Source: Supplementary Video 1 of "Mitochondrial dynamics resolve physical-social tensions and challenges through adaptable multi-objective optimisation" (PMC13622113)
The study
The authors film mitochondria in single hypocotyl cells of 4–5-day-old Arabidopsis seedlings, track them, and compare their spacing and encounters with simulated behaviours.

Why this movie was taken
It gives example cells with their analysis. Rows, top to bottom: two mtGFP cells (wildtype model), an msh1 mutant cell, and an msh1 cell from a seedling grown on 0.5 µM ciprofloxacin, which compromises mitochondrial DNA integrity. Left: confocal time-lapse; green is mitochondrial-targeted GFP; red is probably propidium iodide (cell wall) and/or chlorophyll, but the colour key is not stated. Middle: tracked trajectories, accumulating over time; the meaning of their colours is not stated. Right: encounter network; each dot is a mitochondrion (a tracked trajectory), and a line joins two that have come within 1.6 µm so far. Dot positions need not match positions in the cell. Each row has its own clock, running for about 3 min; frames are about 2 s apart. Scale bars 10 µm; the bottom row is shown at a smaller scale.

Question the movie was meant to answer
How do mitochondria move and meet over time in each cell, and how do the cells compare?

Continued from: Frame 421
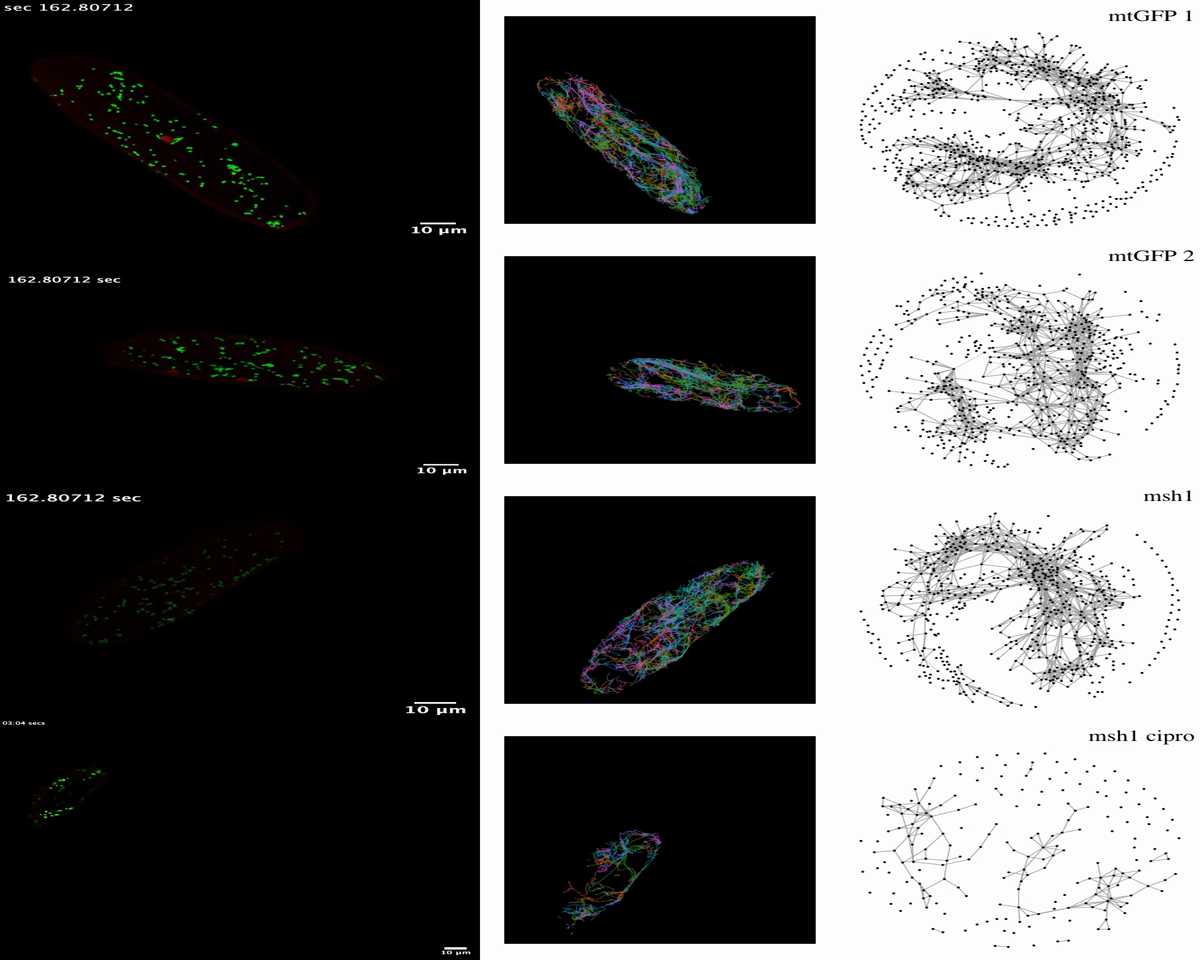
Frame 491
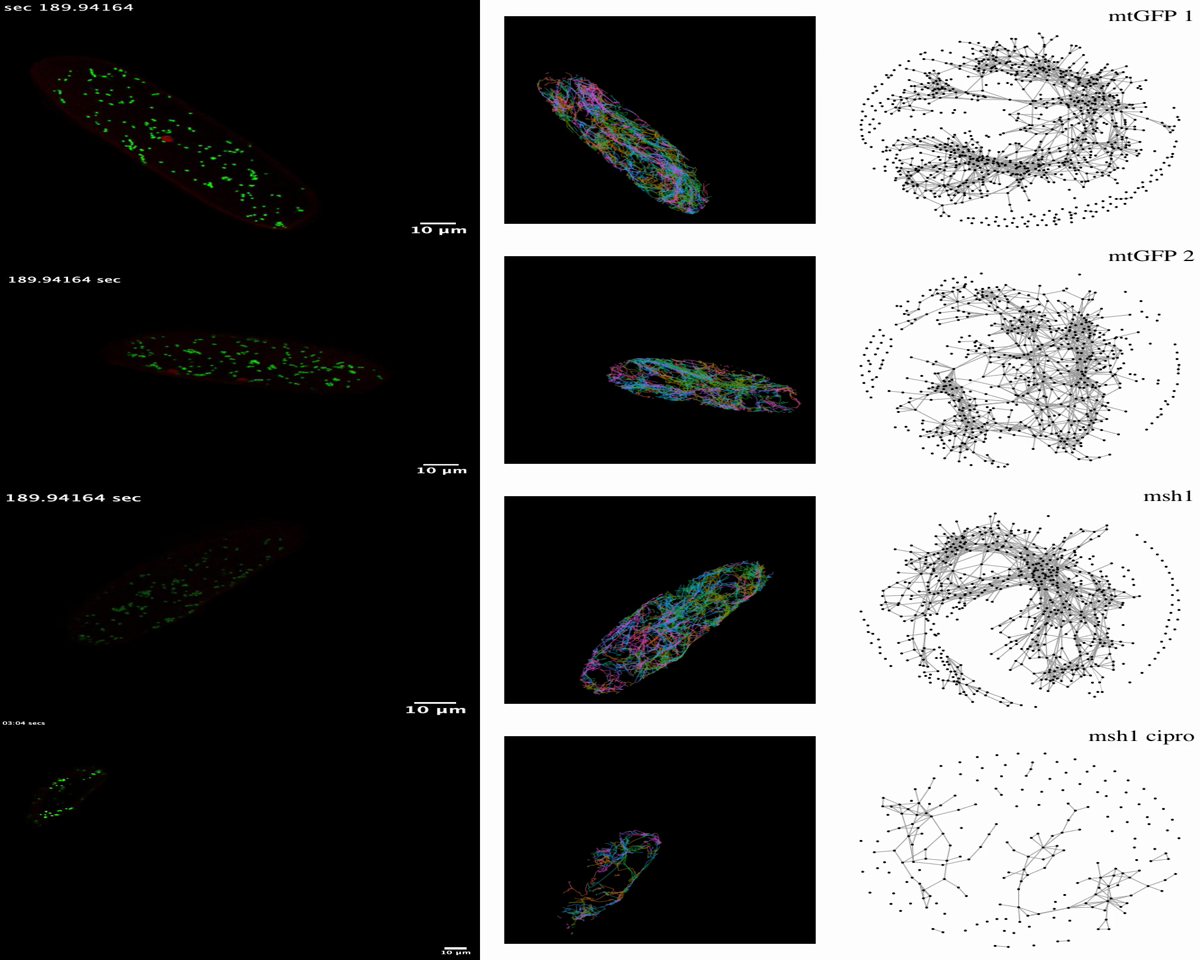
The second wildtype cell's mitochondria spread into one end that had held few of them, and the cell gains encounters at least as fast as in earlier intervals. Its once-outlying group becomes well tied in, with roughly ten links crossing what was an empty gap. In the first wildtype cell, mitochondria leave the loose clumps and partly refill the gaps between them, which supports brief crowding rather than lasting attachment: neighbours meet, then motor-driven movement or streaming probably carries them apart. Their past encounters stay in the network, so the web keeps its connections even as the organelles disperse.

The msh1 cell adds links more slowly than it did at first, although its mitochondria move at about the same speed as at the start. Many of its meetings probably repeat pairs already linked, which adds no new line. Its peripheral chain grows internally but still lacks a tie to the main web, and rounded track-free areas persist.

The ciprofloxacin-treated cell's recording has ended at 184 s, so its unchanged mitochondria and network do not show that movement stopped.

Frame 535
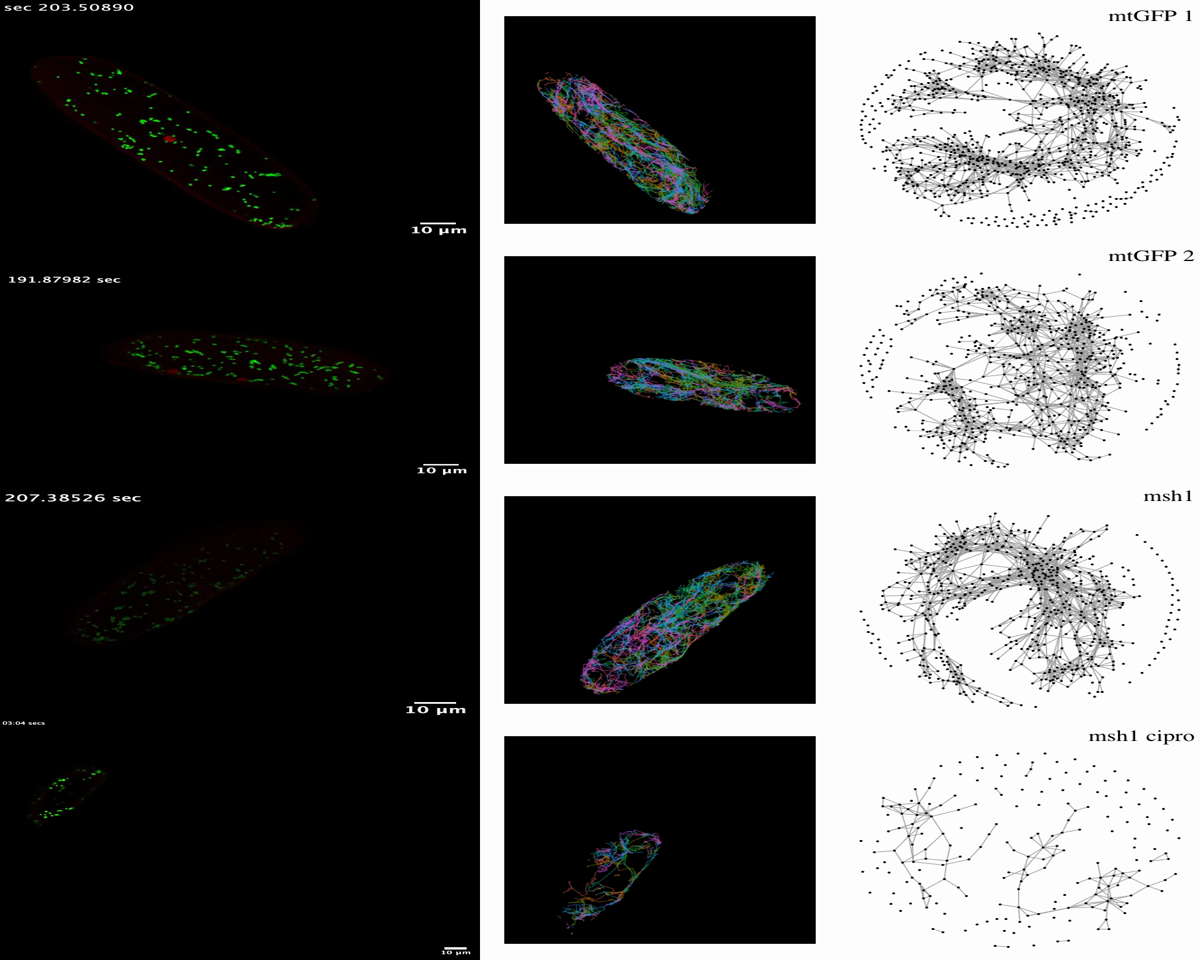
The msh1 mitochondria make one more long-delayed connection: near 205 s, new encounters tie the peripheral chain, the last sizeable separate group, to the main web. Its separation was therefore delayed mixing too. Its population remains shifted toward one end of the cell, and new links keep appearing at about the recent rate, so mixing continues to the end of the recording.

In the first wildtype cell, mitochondria keep trading places while staying about as evenly spread as before, and its network still gains some links until its recording ends at about 204 s. Individual positions are therefore transient, while the record of encounters is cumulative. The second wildtype recording ends at about 192 s, and the ciprofloxacin-treated one had already ended at 184 s; only msh1 is still running at 207 s. None of the still cells shows mitochondria stopping, and final link counts also reflect unequal recording times.

These cells show that local traffic plus occasional long trips can connect dispersed mitochondria. Whether MSH1 loss or ciprofloxacin changes that needs many cells, matched for time, mitochondrial number and how active they are when filming begins.

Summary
These hypocotyl cells keep mitochondria as many separate organelles that move, mingle and disperse. Known plant biology suggests myosin on actin, plus streaming, drives this in thin cytoplasm around the vacuole. In the first 27 s most wildtype mitochondria barely moved, while msh1 mitochondria were livelier and their encounters already formed a broad web. Both wildtype cells then sped up, more than doubling their pace by about 110 s; msh1 stayed steady. Rarer links joined neighbourhoods: the first wildtype cell's two largest groups by 68 s and its small group from about 128 s, the second wildtype cell's outlying group at about 93 s, and the msh1 peripheral chain only near 205 s. Mitochondria in the first wildtype cell clumped (163 s) and partly spread out again (190 s). The ciprofloxacin-treated cell's mitochondria came to line its edges; one encounter at about 157 s joined two of its three groups before its recording ended at 184 s.

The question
The movie answers this partly. It clearly shows how mitochondria move and meet: mostly local traffic on reused routes, with occasional encounters linking distant groups in all four cells. The msh1 web broadened earliest (27–54 s), but both wildtype cells built broad webs after they sped up (81–109 s onward), so the difference is one of timing and degree and may partly reflect how active each cell was at the start. The ciprofloxacin-treated cell stayed sparse, but has few mitochondria in view. One mutant cell, one treated mutant cell, unequal recording times and dim msh1 GFP prevent attributing differences to genotype or treatment. Broken tracks can also inflate the dots, and links show proximity, not fusion or mtDNA exchange.

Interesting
1. Mitochondria in both wildtype cells accelerate during the first 100 s or so, nearly threefold in the first cell, while msh1 does not. The change is fairly certain; its cause is unknown. Recovery from mounting or a response to imaging light are guesses. Waiting before filming, varying laser dose, and filming many cells of each genotype would test this.

2. In the first wildtype cell, a GFP-negative body shifts by only 2–3 µm while mitochondria pass around it. It is probably a plastid, since earlier work with this method collected chlorophyll alongside the wall stain [PMC9467644]. If anchored, it would imply selective transport rather than bulk streaming alone. A plastid marker, inert tracer particles and latrunculin or myosin mutants would test this.

3. Single encounters joined whole neighbourhoods, most clearly in the treated cell and the second wildtype cell. This fits earlier findings that a few itinerant mitochondria link clique-like groups [PMC8136767]. I am fairly sure of the links; broken or late-starting tracks could still distort who bridges whom. Photoactivating mitochondria in one neighbourhood would reveal who crosses and whether matrix contents mix.

